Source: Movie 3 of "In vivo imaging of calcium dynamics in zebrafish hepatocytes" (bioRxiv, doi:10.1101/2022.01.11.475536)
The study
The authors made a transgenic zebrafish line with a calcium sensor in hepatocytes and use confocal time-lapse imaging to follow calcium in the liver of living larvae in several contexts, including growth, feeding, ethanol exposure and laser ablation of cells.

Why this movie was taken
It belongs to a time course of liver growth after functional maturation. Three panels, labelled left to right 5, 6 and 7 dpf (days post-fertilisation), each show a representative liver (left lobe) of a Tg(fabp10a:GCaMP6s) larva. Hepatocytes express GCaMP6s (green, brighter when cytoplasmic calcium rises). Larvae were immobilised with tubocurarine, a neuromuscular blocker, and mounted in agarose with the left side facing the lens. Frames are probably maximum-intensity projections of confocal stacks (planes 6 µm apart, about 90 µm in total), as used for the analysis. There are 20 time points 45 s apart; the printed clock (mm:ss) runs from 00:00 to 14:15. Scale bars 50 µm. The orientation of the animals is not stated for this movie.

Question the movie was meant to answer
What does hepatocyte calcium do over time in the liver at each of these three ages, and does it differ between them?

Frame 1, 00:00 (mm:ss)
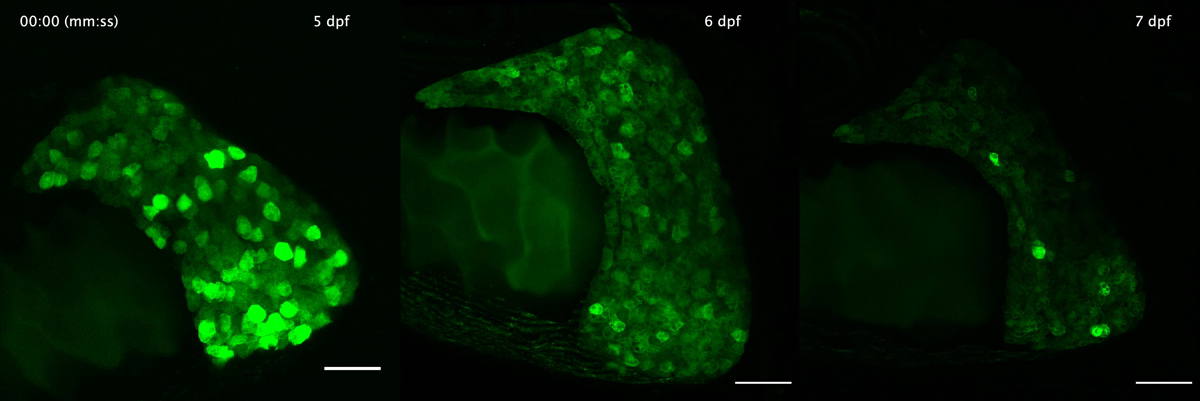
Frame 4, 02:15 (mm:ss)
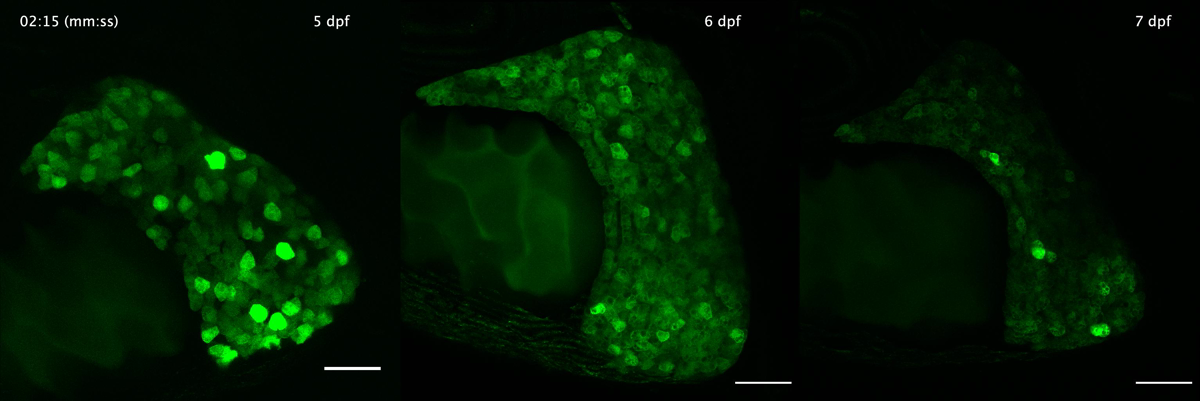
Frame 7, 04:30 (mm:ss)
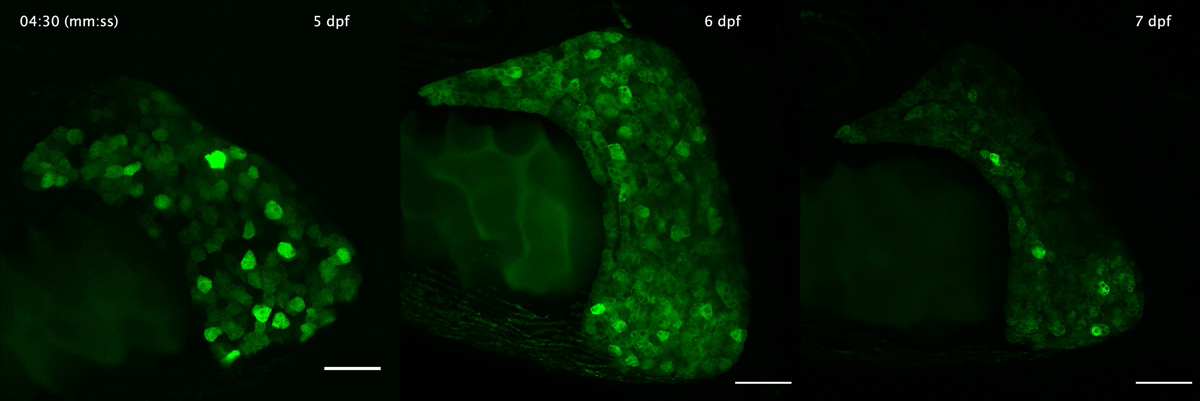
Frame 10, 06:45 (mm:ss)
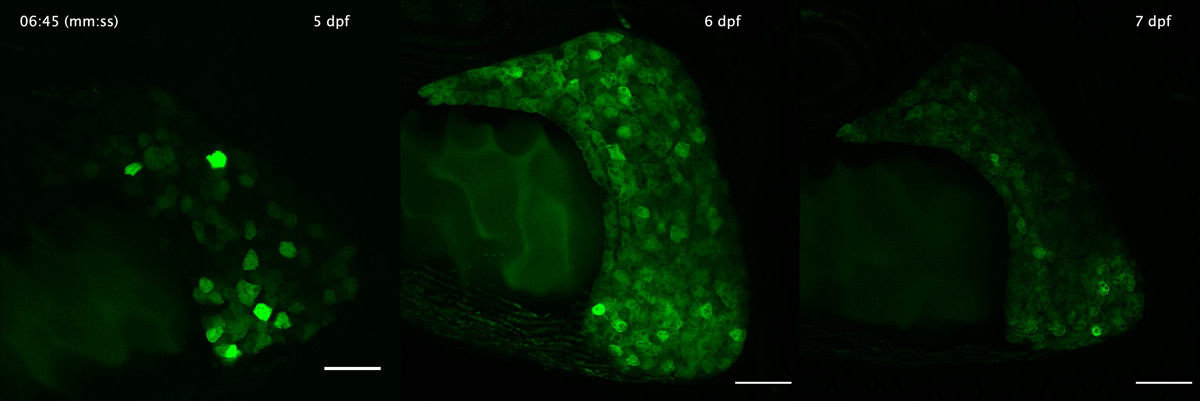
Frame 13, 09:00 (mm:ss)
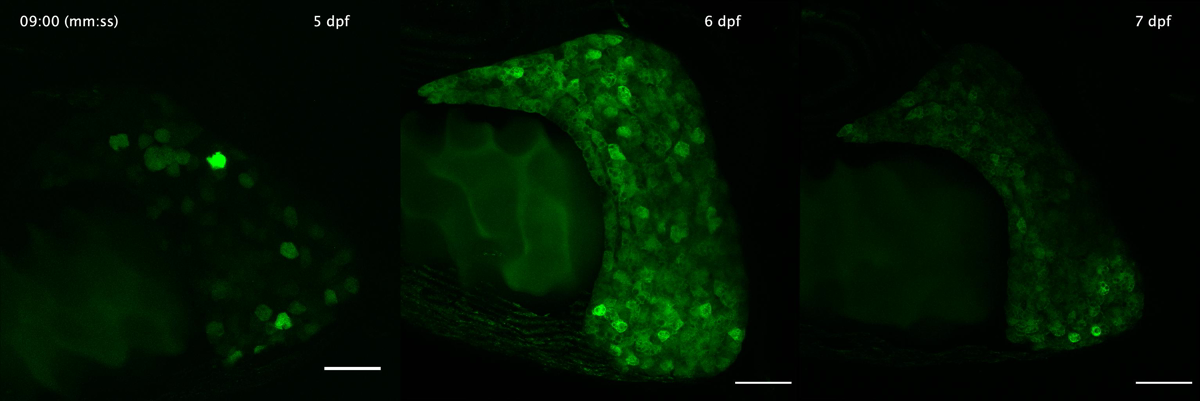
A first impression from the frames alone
Calcium rises and falls in opposite orders along the lobe: the tip peaks after the broad end dims, then darkness spreads from the tip back toward the broad end. Frames show the broad end fading from 00:00 while tip hepatocytes brighten to a peak at 03:00. The tip is then dark by 06:00, most of the shoulder and outer rim by 06:45, and the broad-end group collapses at 07:30. In other livers calcium waves can pass through gap junctions or follow gradients of receptor sensitivity, usually over seconds. A minutes-long, tip-to-base loss would instead suggest a slow regional change in stimulus (circulating hormone, ATP, perfusion, drug) or sensitivity. The reversal of order is inference; a slow tilt or focal drift that starts at the tip is the main alternative.

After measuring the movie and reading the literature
Larval liver calcium fades unevenly, tip early
In one living 5-day zebrafish liver, calcium fell from a high level over about seven minutes: cells of the narrow tip peaked late and mostly darkened early, but the darkness did not sweep smoothly from tip to base, and a small group of cells beside the tip kept re-firing.

The claims that need most proof come first: the cause of the decline is untested, and neither the raw stack nor a second larva with this pattern is available. Everything below describes one 5 dpf liver unless stated.

The first reader saw real calcium dynamics but read too simple a geometry into them. Nearly all hepatocytes start high and end several-fold dimmer. While the broad end fades, the end of the tip brightens to a peak at 03:00 (64 to 89). Of 21 cell spots near the tip, 15 peak at frame 4 or later, against 8 of 79 elsewhere. By 06:00, 15 of the 21 have fallen for good, against 23 of 79 elsewhere. The right rim drops at 06:45 and the lower end by 07:30.

What is not there is a front from tip to base. Fall time is unrelated to distance from the tip (half-fall rho -0.10; quarter-fall -0.02), and outside the tip the trend is reversed (-0.31). Ten of 35 broad-end spots had fallen before the supposed front arrived. The shoulder beside the tip looks extinguished at 06:45 but fires again at 07:30-08:15 and about 10:30 and 12:00.

Focal drift has no support: shifts are at most 0.6 px, gut signal is constant, and dim tip cells stay in place. Bleaching does not fit, because the tip brightens and the other ages do not fade.

The best reading is a high state that subsides with loose regional timing, with oscillation on top in the shoulder. It must stay narrow. Only 17-19 of 102 spots re-fire late, mostly in the shoulder, and neighbours still differ by 2.1 frames on average, against 2.8 when shuffled. The other two waving livers also have regional events, but neither shows this tip-first loss.

The source paper reports waves and oscillations about four minutes apart at this age, but no spatial order, and plots this time course only as counts. In mouse liver, hormone-evoked waves run mainly from pericentral to periportal cells, with mixed local directions. This is a new case of that known kind, and a modest one.

One lead remains. The outer edge peaks before the interior in 3 of 3 Movie 2 waves, but in only 2 of 4 pulses in Movie 3 and 0 of 2 in Movie 1. Against smooth random maps it is borderline in Movie 2 and absent in Movie 3, and stack acquisition time could fake most of a one-frame lag. Fast single-plane imaging of edge and interior together would decide: synchrony would refute it.

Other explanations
1. One slow change of stimulus or sensitivity sweeping tip to base (first reader), about 10%. For: tip, right rim and lower-end zones drop in successive frames; 15 of 21 tip spots v 23 of 79 others fallen by frame 9. Against: fall time does not rise with distance; shoulder re-fires.
2. Regional change without any oscillation, such as a fading systemic drive with local thresholds, about 25%. For: most spots simply decline once. Against: shoulder re-firing. Movies 1 and 2 do not show such a decline.
3. Focal drift or tilt, <5%: stable outlines and gut signal, local re-firing; planes not available.
4. Bleaching, <3%: tip brightens, 6 and 7 dpf do not fade.
5. Within-stack delay. Four planes took 8.6 s in the ablation movie, so ~16 planes may take ~30 s of each 45 s (inference). It can fake order differences below one frame, including much of the tip's one-frame median lead in darkening, but not its late peak.
6. Saturation and overlap in the projection distort broad-end amplitudes, but cannot make the tip rise late.

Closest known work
Nearest: source preprint 10.1101/2022.01.11.475536 (opened): same line, waves and synchronised oscillations; no spatial order. PMC6180170 (Verma 2018; opened as passages): vasopressin-perfused mouse liver, pericentral-to-periportal waves with local asynchrony and mixed causal directions. Same: regionally timed hepatocyte calcium. Differs: mouse, added hormone, lobule scale, 4 s frames, no minutes-long loss. Left as new: only the regional timing of one larval liver's decline. PMC10987586 and PMC8197303 (opened for liver/calcium terms, no match). PMC5226819 (abstract opening only). Eight searches gave no other zebrafish hepatocyte calcium paper; a journal version may exist outside what I could search.

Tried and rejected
Single axis front. Drift, gain change, bleaching. Edge depth as organiser of the main fall: first-dark v depth rho -0.03, p=0.75. A depth correlation of -0.73 in frames 10-13 mixes the lower end's fall with re-firing and is not used. In Movie 1 a straight-line axis fits the lag better (|rho| 0.79, best of 36 angles, 15 cells) than edge depth. A check gave no output and was rerun as a check. Not run: a per-zone count of all earlier re-firing, and a repeat with raw stacks.

